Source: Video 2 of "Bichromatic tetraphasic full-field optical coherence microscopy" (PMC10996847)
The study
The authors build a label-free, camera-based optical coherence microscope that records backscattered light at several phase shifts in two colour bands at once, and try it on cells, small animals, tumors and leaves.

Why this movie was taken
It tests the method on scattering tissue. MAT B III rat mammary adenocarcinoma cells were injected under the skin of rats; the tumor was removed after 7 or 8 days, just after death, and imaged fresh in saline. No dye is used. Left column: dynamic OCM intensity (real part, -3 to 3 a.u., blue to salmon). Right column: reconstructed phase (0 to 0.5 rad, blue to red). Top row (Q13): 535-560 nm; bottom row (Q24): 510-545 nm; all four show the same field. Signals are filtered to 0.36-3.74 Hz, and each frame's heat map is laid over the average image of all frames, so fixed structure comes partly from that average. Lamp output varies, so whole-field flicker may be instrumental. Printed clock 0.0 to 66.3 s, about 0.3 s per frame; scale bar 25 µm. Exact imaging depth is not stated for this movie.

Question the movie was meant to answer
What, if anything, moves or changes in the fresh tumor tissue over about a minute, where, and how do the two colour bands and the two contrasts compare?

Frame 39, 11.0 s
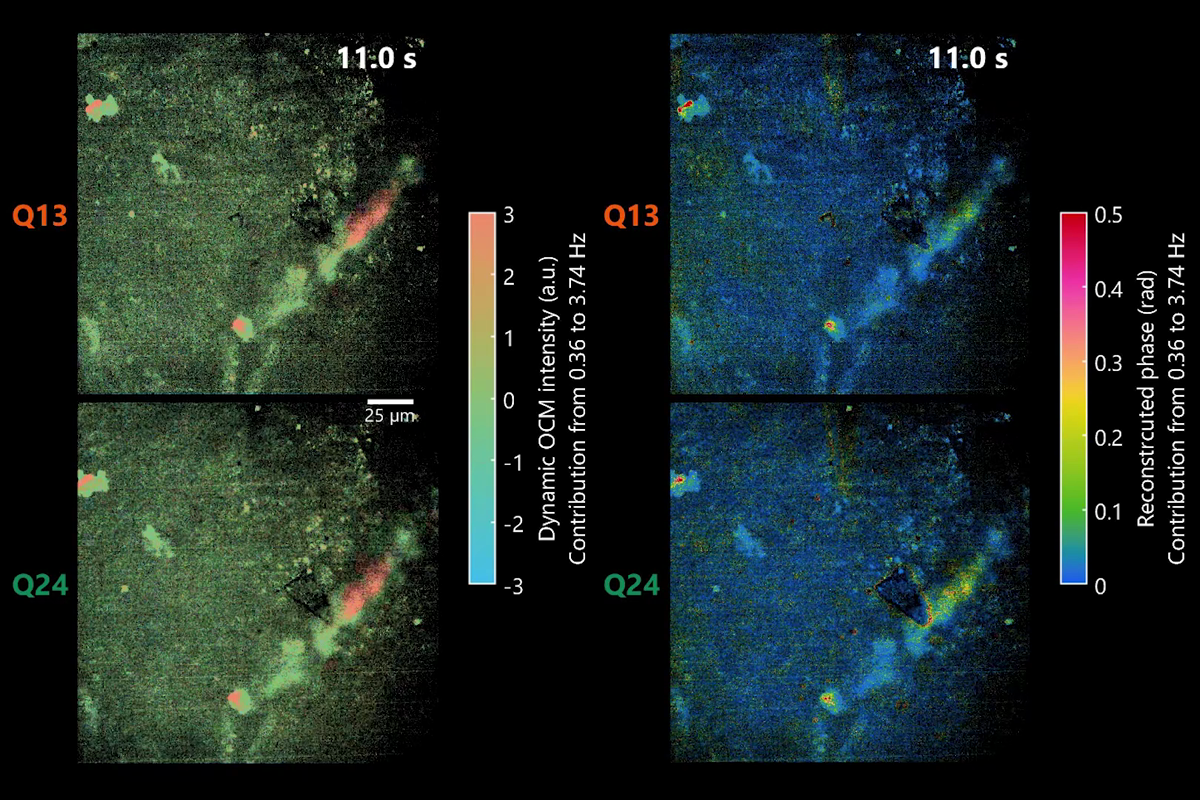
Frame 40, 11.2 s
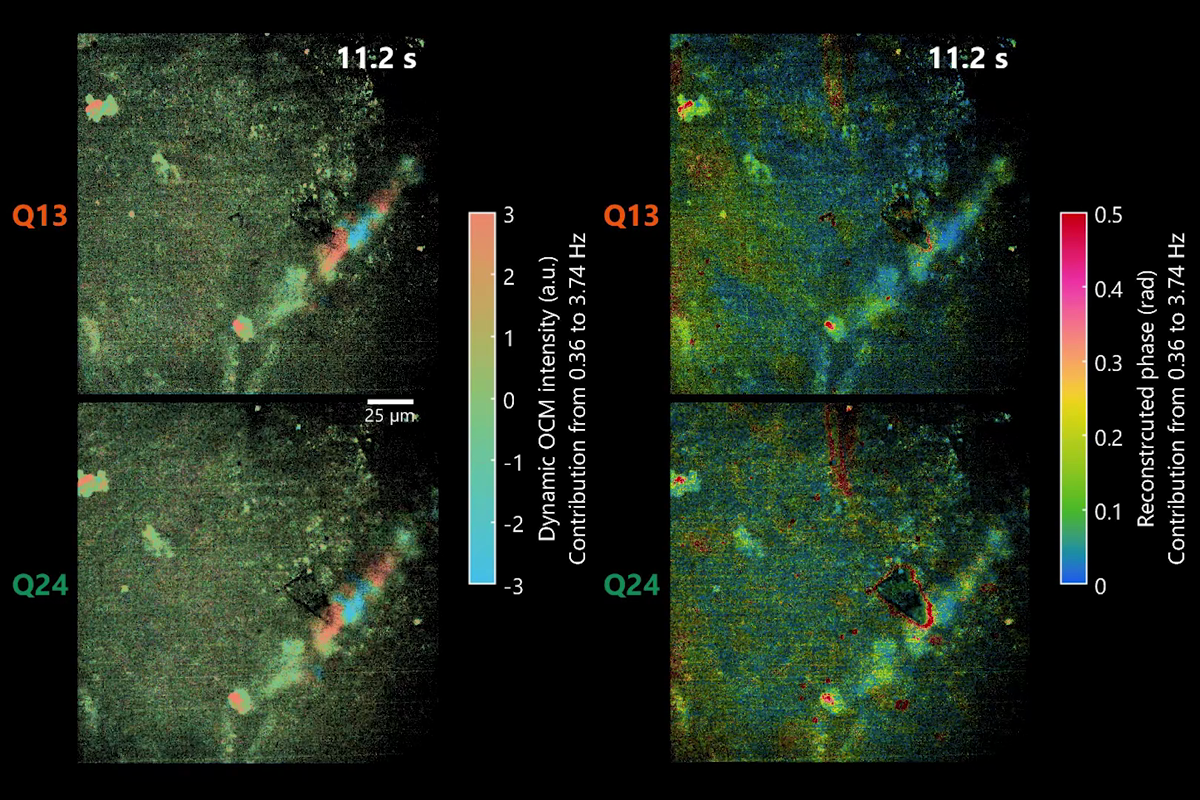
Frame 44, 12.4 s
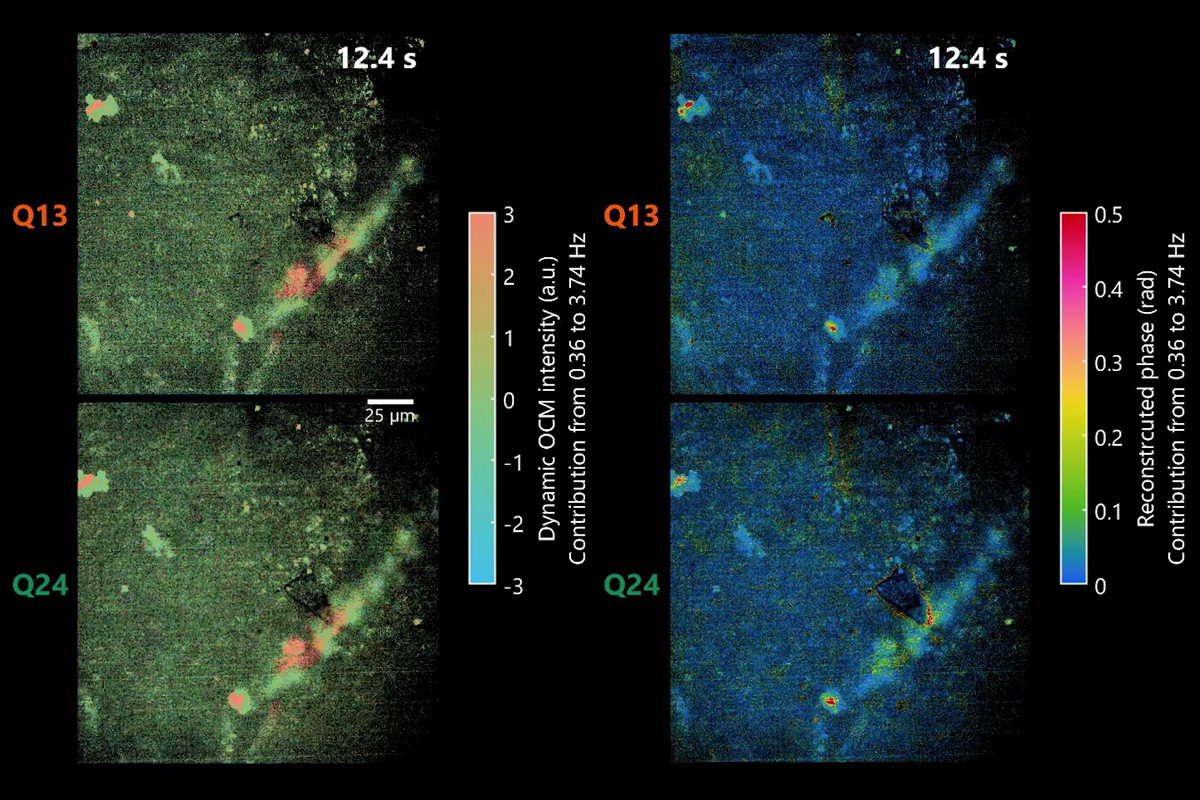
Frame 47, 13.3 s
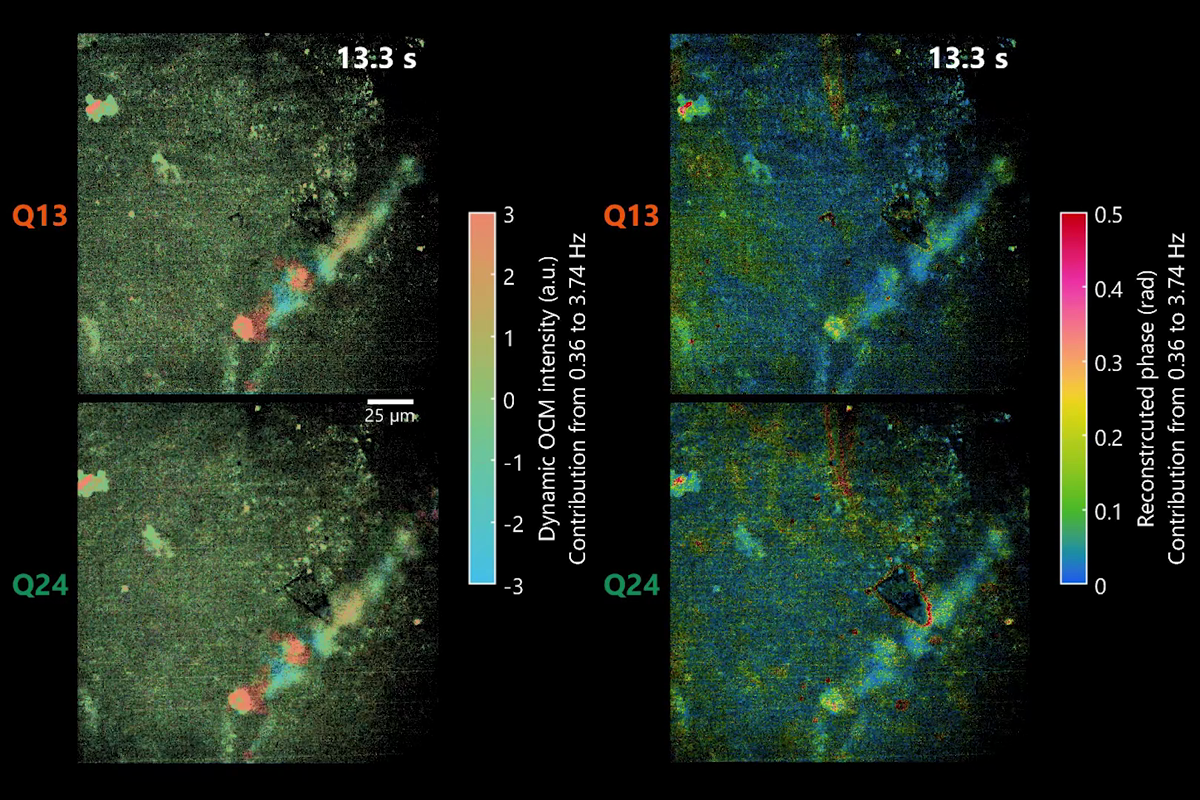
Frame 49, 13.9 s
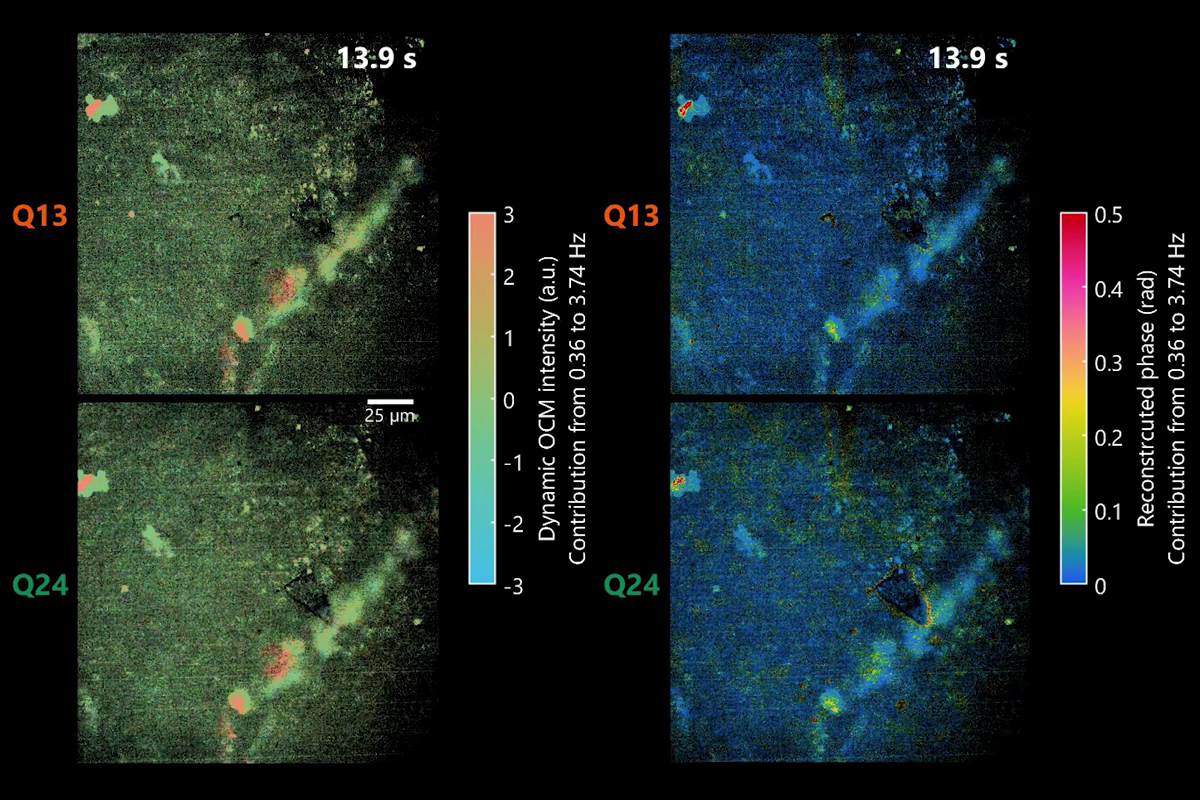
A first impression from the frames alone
Cell-sized patches travel forkward outside the strand, by at least two side routes. Seen in both bands: compact positive patches run along the outer flank (about 8.6-10.7 s and 38.2-42.6 s, the later one entering the outer branch without passing the fork). Others run over parenchyma on the opposite side (48.5-49.7 s and 63.6-66.3 s, the last from the gap rim to beside the lobe). They share direction, and late in the movie roughly the speed, of the in-strand pulses. Inference: loose carcinoma or blood cells or debris are carried in a current wider than the strand, probably saline over the cut surface. This undercuts residual flow confined to one vessel. Leaky or parallel channels remain possible. It matters because dynamic OCM of excised tissue could mistake bath drift for tissue activity.

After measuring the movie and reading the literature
Side-lane cells mostly keep to one channel
In one freshly removed rat tumor, cell-sized patches do travel beside a bright strand, but nearly all keep to one forking band about 16-30 micrometres wide, and patches in a nearby channel move the opposite way (6 of 6 events), which fits blood cells in vessels better than debris drifting in the bath, though no test of the vessel wall or depth was possible.

The observation is real; the explanation offered for it is not supported, though not fully excluded. The deciding tests (depth stack, lumen label, stopped bath, fixed tissue) cannot be run on this movie, and there is only one tumor field.

Cell-sized patches, 7-10 µm across (five measured), travel outside the bright strand in the direction of the pulses inside it, in 4 of 4 cited episodes. The clearest runs along the outer flank in frames 131-146 and leaves by the outer branch while a companion runs down the strand. In 4 overlapping pairs, flank and strand speeds agree within 25%, about 38 and 42 µm/s early, 20 and 22 µm/s late; unguided speeds scatter much more, but the direction agrees in 17 of 17 windows.

The first reader inferred a current wider than the strand, probably saline over the cut surface. Passive carriage fits; a bath current fits poorly. First, between frames 7 and 214 the detector found 491 blobs around the strand and 56 at lower left, but 4 in the larger remaining area once two flickering fixed clusters are set aside, although comparable synthetic patches there were recovered 98-100% of the time. The projected band is 16-29 µm wide and forks around a quiet island. Second, patches in the lower-left channel move up the image in 6 of 6 events while strand patches move down (two also checked in frames). That excludes uniform drift, not an eddy. Third, the paper places the image about 15 µm below the surface, which leaves a saline-filled crack possible.

'Outside the strand' therefore probably means the margins of a wider lumen, about 55%, or an adjoining cleft or channel, about 20%. Two outer-flank patches ended in the outer branch and one inner-side patch in the inner branch, as lanes of one dividing stream would. Several results weaken this: a maximum projection is always broader than a mean; the strand box was drawn afterwards and is wider than the band; only 1 of 2 paired inner-side patches was slower than the strand; lower-left speeds show no steady slowing; and the two channels could not be linked. That the patches are blood cells is inferred from size and the paper's label of the strand as a vessel.

The 'dark gap' is probably instrumental: a similar mark sits in the same place on bare glass and in another tumor field.

The paper already says this movie shows blood cells in a vessel or cells in the extracellular space, and maps their timing. It reports no lanes, branch choice or counter-flow. Single blood cells were followed by full-field OCT in the living eye, and microvascular flow briefly outlasts cardiac arrest. What is left as new is modest.

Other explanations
1. Bath current over the cut surface or in a saline-filled crack (first reader's view), about 15%. For: shared direction and similar speed on flank and strand (4 of 4 pairs within 25%); outermost patches overlie texture with no visible vessel. Against: 4 blobs in the largest remaining area despite 98-100% recovery of comparable synthetic patches; forking path; opposite flow at lower left in 6 of 6; stated depth of about 15 µm. The counter-flow excludes a uniform drift, not an eddy; the stated depth does not exclude a crack.
2. Perivascular cleft, lymphatic or leaky parallel channel, about 20% (counted above as confined flow). For: dim lanes set off from the bright core. Against: lanes merge with the strand in the maximum projection and share its branches. Not separable without depth data.
3. Instrument artefact (flicker, filter ringing, stage drift), under 3%. Against: translation in both bands, opposite directions in one field, fixed spots stay put. Flicker exists and was subtracted.
4. Active cell migration, under 1%: 12-42 µm/s far exceeds crawling speeds (established knowledge).
The remainder is unassigned.

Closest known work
PMC10996847 (source, opened): same movie; already says it shows moving blood cells in a vessel and cells in the extracellular space; side routes not analysed.
PMC7171111 (nearest independent paper; opened at passages): full-field OCT of living human limbus; single 7 µm blood cells followed, slowest near vessel walls, about 0.4-1 mm/s. Same: label-free single cells in vessels. Differs: living eye, roughly 20-fold faster.
PMC4735796 (opened at passages): simulated red cells at bifurcations; cell distribution between branches. Differs: no tissue.
PMC4898356 (opened at passages): sublingual microvascular flow partly preserved to the third minute of cardiac arrest. Differs: whole pig.
PMC10767057 (not opened, search abstract only): red-cell partitioning in microfluidic bifurcations.
Left as new: only the measured lanes, branch use and opposite flow in one field of excised tumor.

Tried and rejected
Pairwise space-time correlation: modest forward asymmetry for strand, outer and lower-left paths, none for the inner side; parenchyma paths gave a near-symmetric zero-lag peak; no speeds taken from it. U-turn link from left-branch exit to lower-left entry: best r 0.13, SD 0.08, not significant. Radon-type energy test peaked at zero velocity for strand and outer paths, i.e. failed to detect motion plainly visible there, then crashed; replaced by the event-wise slope search. Wall-drag profile: only 2 paired inner events, 1 slower. Network-wide slowing: not seen at lower left. First call failed on a missing module.

